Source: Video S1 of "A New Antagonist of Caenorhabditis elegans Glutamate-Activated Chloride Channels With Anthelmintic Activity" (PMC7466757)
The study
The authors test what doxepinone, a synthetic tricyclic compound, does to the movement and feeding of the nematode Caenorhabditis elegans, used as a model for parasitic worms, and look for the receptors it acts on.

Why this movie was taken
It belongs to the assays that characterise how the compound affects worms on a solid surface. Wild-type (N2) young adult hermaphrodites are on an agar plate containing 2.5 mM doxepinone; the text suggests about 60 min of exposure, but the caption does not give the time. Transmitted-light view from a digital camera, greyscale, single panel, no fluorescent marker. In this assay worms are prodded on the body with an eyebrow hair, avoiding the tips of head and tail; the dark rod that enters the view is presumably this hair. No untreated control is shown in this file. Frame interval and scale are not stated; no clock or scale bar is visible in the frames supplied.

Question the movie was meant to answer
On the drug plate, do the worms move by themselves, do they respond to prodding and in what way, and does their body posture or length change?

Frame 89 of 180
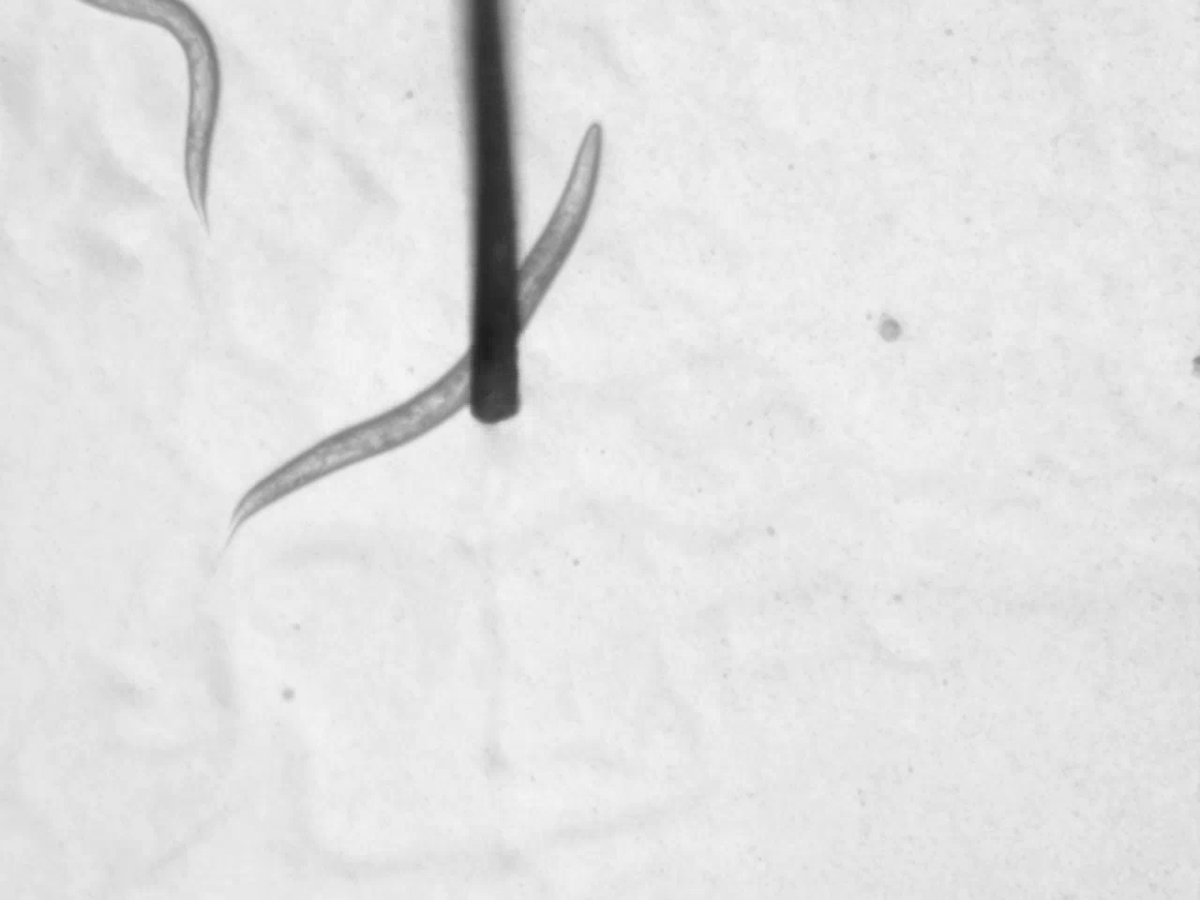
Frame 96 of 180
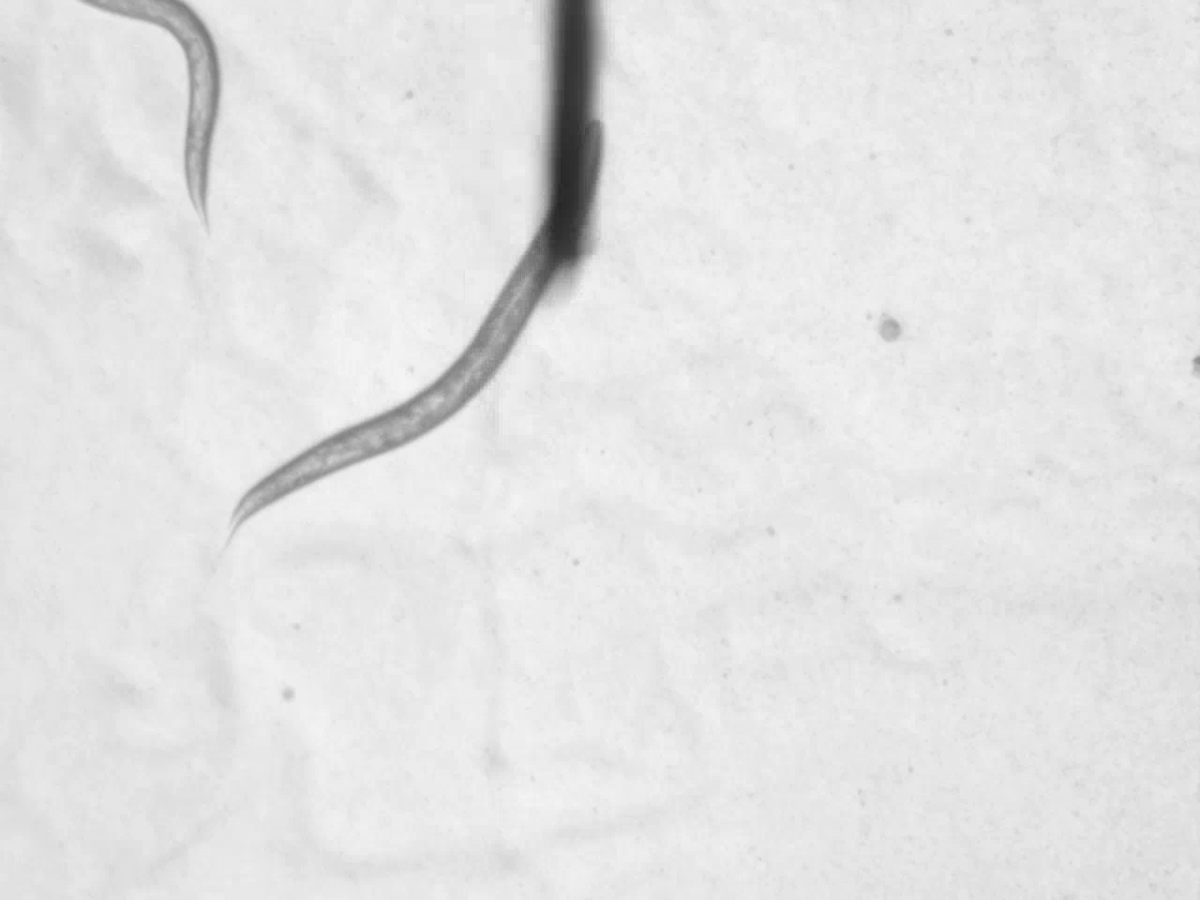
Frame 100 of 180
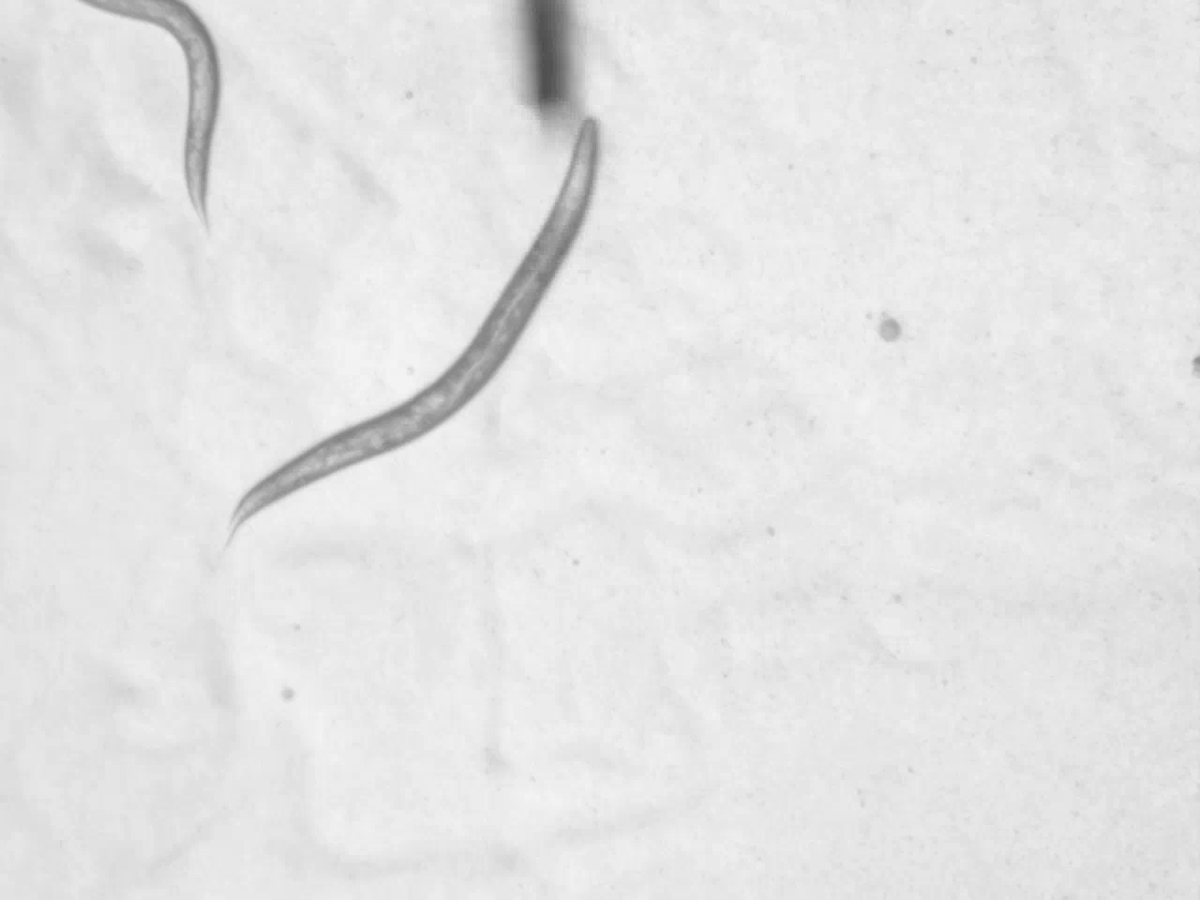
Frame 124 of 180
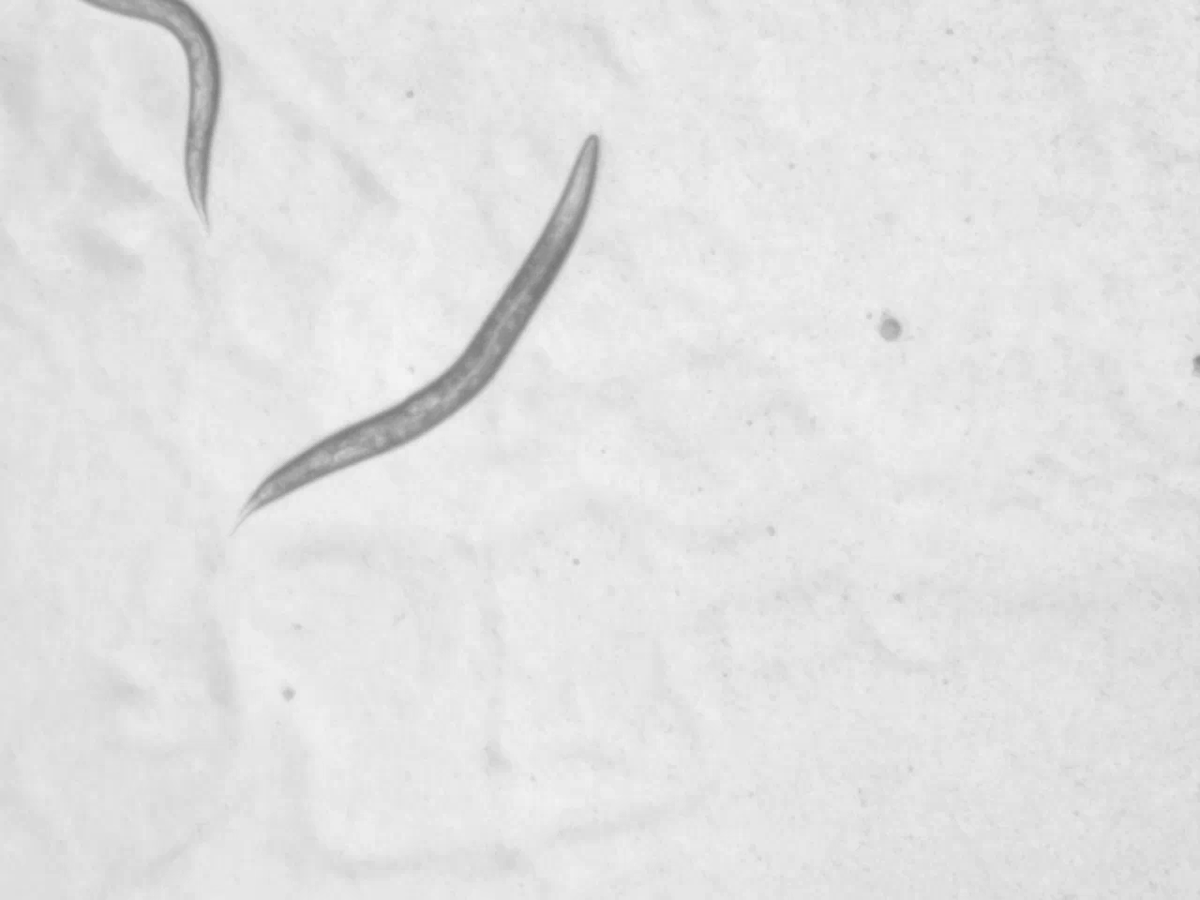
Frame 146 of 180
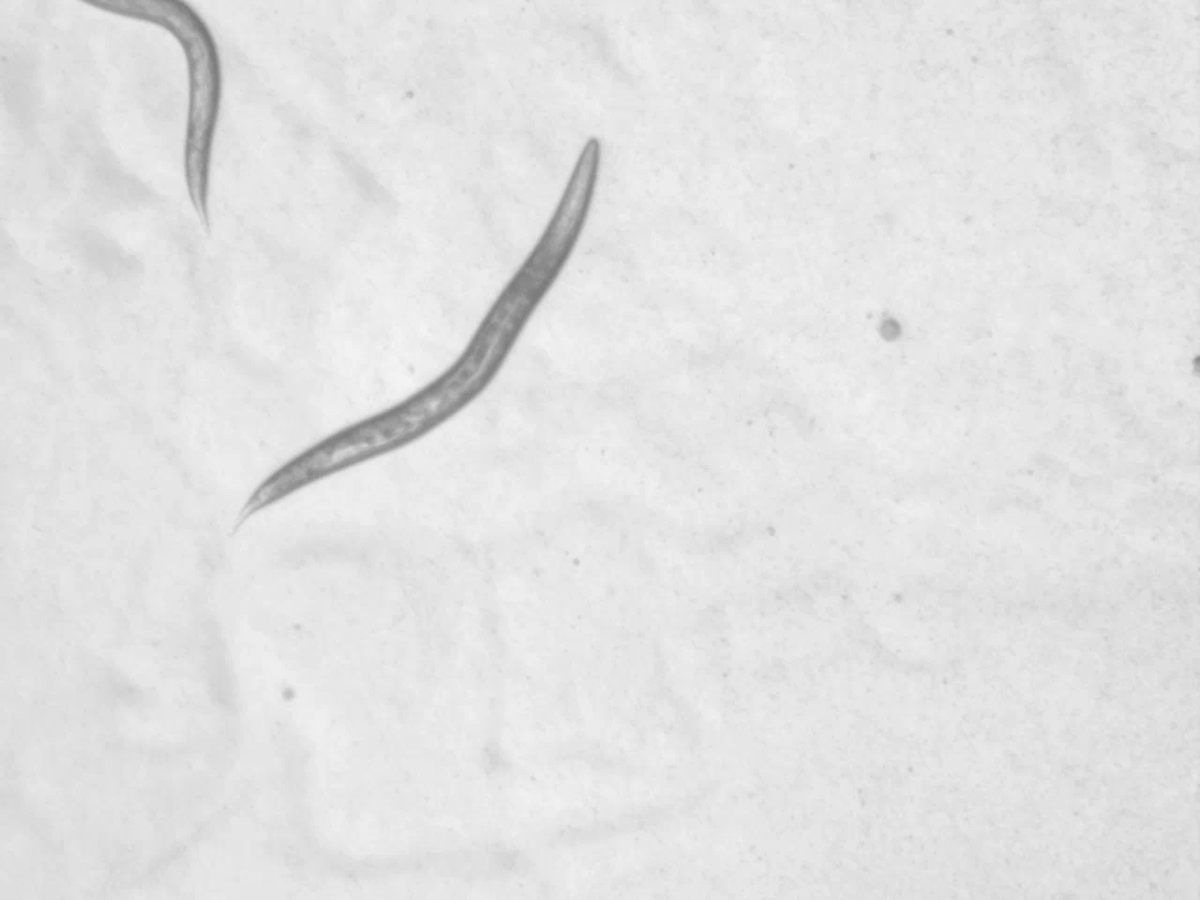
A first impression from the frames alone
Delayed lengthwise contraction without any crawling wave, after the hair has gone. Seen: the worm keeps one outline from about frame 106 to 112, then nose and tail tip both draw toward the mid-body while the overall curve is largely kept and no bend travels. By the earlier notes' measurement the body is about 6% shorter by frame 124 and about 7% by frame 140. The second worm's visible rear does not move. Established: front-half touch in an untreated worm normally triggers backing with dorsal-ventral alternation. Inference: dorsal and ventral muscle contracted together, so muscle works while the crawling pattern is missing. The gap of roughly ten frames after the hair clears is odd for a touch reflex. It could mean a slow response, a reaction to release or vibration, or a spontaneous event. Repeated video frames may distort the gap.

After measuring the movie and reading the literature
Drugged worm shortens after prodding without crawling
A worm slowed by an experimental anti-worm compound lies still while a hair is drawn along it, then shortens by roughly 6-8% shortly after the hair lifts and partly relaxes, without crawling; this is the response the authors themselves describe.

The prodded worm in this film does shorten, in the manner described: 1 of 1 here, and 1 of 1 in the ivermectin film, against 0 of 2 unprodded neighbours. What cannot be tested comes first: there is no untreated worm, no sham pass, no repeat prod, and no clock. Cause and mechanism are therefore inferred.

While the hair lies across the worm (frames 1-94) its nose and tail hold still within 2 px. The hair is then drawn forward over the front half and lifted, and the nose moves 4 px outward. The worm stays long up to frame 112. From 113-114 nose and tail move towards each other, and by 133-140 the body is 6-8% shorter, depending on the outline threshold. Internal texture, independent of the tips, shows 8% shortening of the trunk. The head does not shorten, so 'mostly the middle' should read 'the trunk'. The bend is kept and no wave travels. By frame 178 the body has partly lengthened, mainly at the tail; the nose has not returned. Width rises less than constant volume would predict, which I could not resolve.

In the ivermectin film the worm shortens by 10-11% from its untouched length, then partly relaxes, without crawling. About a third of that is already present in the first hair-free frame, so a response purely to release is not supported there.

Passive recoil is a poor explanation in S1, because the nose retracts 19 px after a 4 px pull. The best explanation is a touch-evoked contraction of body muscle (about 80%). That muscle on both sides contracts is an inference from posture. One part of the first reader's reasoning needs correcting: wild-type animals also shorten to about 94% after harsh touch and then crawl away. What is missing here is the crawl. Contraction and relaxation without backing is also the known 'rubberband' behaviour of certain mutants.

The lag is real in the file of S1: 10-14 frames, with a full refresh at 109 still showing the worm long. Its duration is unknown, and the slow course after 116 is partly a product of sparse refreshes. A drug-slowed reflex is possible but untested.

The paper states the core finding in its text and in this film's caption: immobile worms respond to prodding by contracting body muscle. Its prodding figure gives responder fractions only. Similar statements exist for ivermectin. Amplitude, relaxation and lag are small additions from one worm. I score it as in the source paper, with low interest.

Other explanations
1) Passive elastic recoil after the hair pulls the worm: about 3% in S1. The outward pull was 4 px at the nose, the retraction 19 px, ending 15 px behind its position in frames 1-94, and the tail moved in too. In Video 2 the pull was larger (nose x 405 to 386) and the nose ended at 429, behind its start. Harsh touch to tetramisole-paralysed worms gave no shortening (99 +/- 1%), though that drug state differs.
2) Response to release or vibration rather than to contact: about 7% as a distinct mechanism. In S1 shortening follows lift. In Video 2 it had already begun by the first hair-free frame, which speaks against a pure release response. Sliding and lift coincide in both.
3) Spontaneous contraction coinciding with the prod: about 6%. None in frames 1-112, none in 2 neighbours, same order in Video 2; but two events cannot exclude it.
4) Video artefact: about 1% for the shortening. Sparse codec refresh distorts the time course, but fixed marks and the neighbour hold still.
5) Loss of GABA inhibition by the drug (shrinker-like state), a mechanism within the best explanation: cannot be told from the film. GABA-receptor mutants remain sensitive to doxepinone, which argues against that receptor as the main target.

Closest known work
Nearest: PMC7466757 (source; passages read): the same response in the same film, named in the caption. Left over: its size, partial relaxation and lag in one worm, which are details and not a new result.
PMC7986531 (passages read): untreated wild type shortens to 94 +/- 2% and 95 +/- 3% after harsh head/tail touch, 98-99% by 2 s; GABA-transmission knock-outs to 90-92% with slower recovery. Same: shortening of similar size. Differs: worms then crawl away; no drug; shortening seen immediately after touch.
PMC3990606 (passages read) and PMC6901230 (passages read): ivermectin gives stationary worms that answer prodding by contracting body-wall muscle. Differs: other drug, no length trace in the passages read.
PMC3930498 (passages read): 'rubberband' sup-9 gain-of-function worms, prodded on the head, contract and relax along the whole body without backing. Same sequence; differs: mutant with a two-pore potassium channel, flaccid.
PMC13110406 (passages read): light, not touch, arouses ivermectin-paralysed worms.
PMC13518797 (passages read) and PMC5438190 (opened, no match): nothing on a delayed shortening found.

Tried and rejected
Phase correlation of nose and tail patches gave shifts of no use (dominated by background); fixed line probes replaced it. Texture matching in S1 after frame 140 jumped at several points (scores about 0.65-0.79, neighbours disagreeing), so regional relaxation is not claimed. Masks at frames 100-102 merged worm and hair and were dropped. The Video 2 tail probe returned the crop edge, so length there was redone at five thresholds and by texture; one texture point jumped at the first step (1 to 68) and is not used. My earlier statement that Video 2 shortens only after the hair lifts, by 3-6 frames, did not survive that check and is withdrawn. No file time base was found beside the frames, so no latency in seconds is given.

